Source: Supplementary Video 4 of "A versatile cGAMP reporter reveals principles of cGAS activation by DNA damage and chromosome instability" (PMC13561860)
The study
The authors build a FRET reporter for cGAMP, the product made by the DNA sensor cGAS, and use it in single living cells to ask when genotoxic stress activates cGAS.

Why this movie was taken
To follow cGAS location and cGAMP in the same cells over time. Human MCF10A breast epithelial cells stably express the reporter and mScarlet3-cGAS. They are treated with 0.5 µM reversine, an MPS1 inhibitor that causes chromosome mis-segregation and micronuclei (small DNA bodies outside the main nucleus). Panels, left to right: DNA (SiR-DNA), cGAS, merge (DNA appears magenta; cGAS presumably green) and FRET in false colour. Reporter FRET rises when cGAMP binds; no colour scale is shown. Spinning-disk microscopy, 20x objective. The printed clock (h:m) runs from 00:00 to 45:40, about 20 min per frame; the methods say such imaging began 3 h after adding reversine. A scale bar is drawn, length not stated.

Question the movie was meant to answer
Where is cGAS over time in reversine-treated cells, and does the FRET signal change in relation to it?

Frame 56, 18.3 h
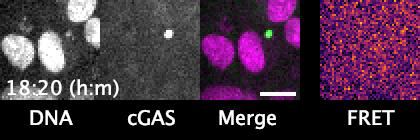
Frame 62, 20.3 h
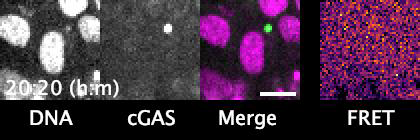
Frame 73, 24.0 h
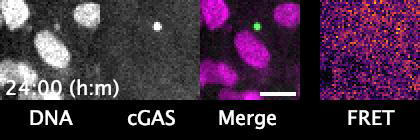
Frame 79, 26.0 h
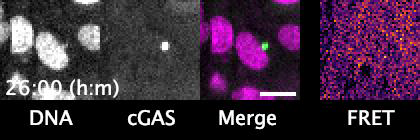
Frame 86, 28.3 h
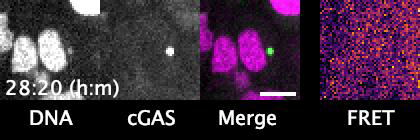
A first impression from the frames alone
CGAS sits on micronuclear DNA for about 18 h without detectable FRET; FRET rises only after the cell passes through mitosis. Seen: a bright mScarlet3-cGAS focus appears at 17.0 h and persists to mitosis (35.3 h) with no sustained FRET rise. FRET then stands above its surroundings over this cell in nearly every frame from 37.0 h and peaks at 41.7 h. Established: nucleosomes restrain cGAS, and mitotic phosphorylation silences it until exit. Inference: passage through mitosis, rather than recruitment, may make already bound cGAS active, for example through envelope breakdown, chromatin remodelling or dephosphorylation at exit. This is one cell with grainy FRET.

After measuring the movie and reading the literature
Late FRET rise does not resemble true activation
In one cell, a DNA sensor sat on a broken micronucleus for about 18 hours without a clear signal, as the paper already reports; the later brightening starts around entry into division, lies mostly over the chromatin and fades, so it is more likely a measurement artefact than sensor activation, though the cause could not be tested.

First, what could not be tested. This is one cell in one movie, in false colour. Raw FRET channels, a cGAMP-blind reporter and dead cGAS are not available, and the source figures could not be opened. The cause of the late FRET rise is therefore unproven.

The first half of the finding is sound. A small DNA body beside the nucleus fills with cGAS at 17.0 h and keeps it in 56 of 56 frames until mitosis at 35.3 h, with no sustained FRET step. This is the point for which the authors show the movie.

The second half would be new. A FRET excess does exist: 7.6 display units during the focus, 23 at 37-41 h, 32 at 41.3-42 h, then 14. Moving the mask elsewhere did not reproduce the 37-42 h values.

But it does not behave as expected for cGAMP, a diffusible molecule. In two of two activated cells in Video 3 the signal is stronger just outside the nucleus than inside, fills the cytoplasm and lasts for hours. Here it is strongest over chromatin and near background within 4 px at the peak. It is already present as chromosomes condense, when cGAS is reported to be silenced, although that onset is less secure statistically. It then roughly halves, whereas the authors suggest slow reporter off-kinetics. Two neighbouring interphase nuclei brighten moderately over the same period, as does another post-mitotic cell without a bright focus.

A ratio artefact over compact chromatin is the most likely reading, at about 60%. Several measurements weigh against any single cause. Two plates dividing at 1.0 h and the lower-left cell during its mitosis show no clear rise, so rounding alone fails. FRET follows the cGAS-bright part of the nucleus late on and slightly at the interphase focus, but not significantly at the peak, so red-channel spill-over is also unproven. A larger, roughly cell-sized disc rises too, from 8 to 16-20, which leaves room for a weak true signal.

The nearest published test, by STING imaging in single cells, found that cGAS captured on micronuclei during mitosis does not activate STING in the next interphase; the suggested dephosphorylation at exit is known. What remains new is a weak excess in one cell, not established as cGAMP. Raw cytoplasmic ratios for this cell, and mitoses with the authors' cGAMP-blind reporter, would settle it.

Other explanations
1. Weak real cGAMP after mitosis (about 15%). For: excess above moved-mask null, larger disc also rises, 2 control mitoses show no mitotic rise. Against: present at entry, chromatin-centred, falls although the authors suggest slow reporter off-kinetics. Even if real, 1 cell cannot show that mitosis caused it.
2. Post-mitotic ratio effect unrelated to the micronucleus (an artefact subtype, included in the 60%). For: 1 of 1 other cell followed after mitosis, with no bright earlier focus, has a chromatin excess in 17 of 18 frames of 121-138 except frame 127 among measured objects in that cell, ring near zero. Weak control: dark field edge, text over DNA, tracking not manual. Against: smaller (mostly +3 to +19).
3. Bridge or failed division as trigger, if real (about 8%): two touching lobes with patchy cGAS; authors link about 70% of reversine responders to cGAS+ bridges. A bridge itself was not established here.
4. cGAMP from a neighbour (about 5%): no stronger source seen.
5. Chance or an unmodelled field pattern (about 12%): disfavoured at the peak, not at onset.

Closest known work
Nearest: PMC10837050 (opened). cGAS captured on micronuclei during mitosis persists but does not activate STING in the next interphase: a single-cell test of nearly this proposal, negative. Differs: STING relocation, fusion-derived micronuclei, and mostly capture at mitosis rather than 18 h beforehand.
PMC13561860 (opened): same movie, same lack of cGAMP from micronuclear cGAS.
PMC11962129 (opened): 0.5 uM reversine, ruptured micronuclei do not activate a STING biosensor in HeLa; no later mitosis followed in the passages read.
PMC7186227 (opened): CDK1 silences cGAS and PP1 restores it at mitotic exit; the proposed mechanism, in bulk cells.
Not opened: PMC8171060 (abstract), PMC13258145 (abstract opening), Harding 2017 (citation only).
Left as new: only the weak post-mitotic FRET excess in 1 cell, which is not established as cGAMP.

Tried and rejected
Noise: disfavoured at 37-42 h by moved-mask null; not firmly at mitosis (1.1%). Panel misregistration: best shift 1-2 px up to frame 126, unreliable later. Brightness via pixel CV: nucleus below surround in every phase including interphase, inconclusive. Nuclear compaction: rho -0.38, p 0.03 after frame 106, but frames are autocorrelated. Rounding alone: not supported by the 1.0 h plates or the lower-left mitosis. Automatic tracking before about frame 28 is unreliable, so the 0-17 h baseline is approximate. Mitoses in Video 3 too few and dim to quantify. Not run: raw ratio, cGAMP-blind reporter, dead cGAS, other cells with ruptured micronuclei (none in these movies).

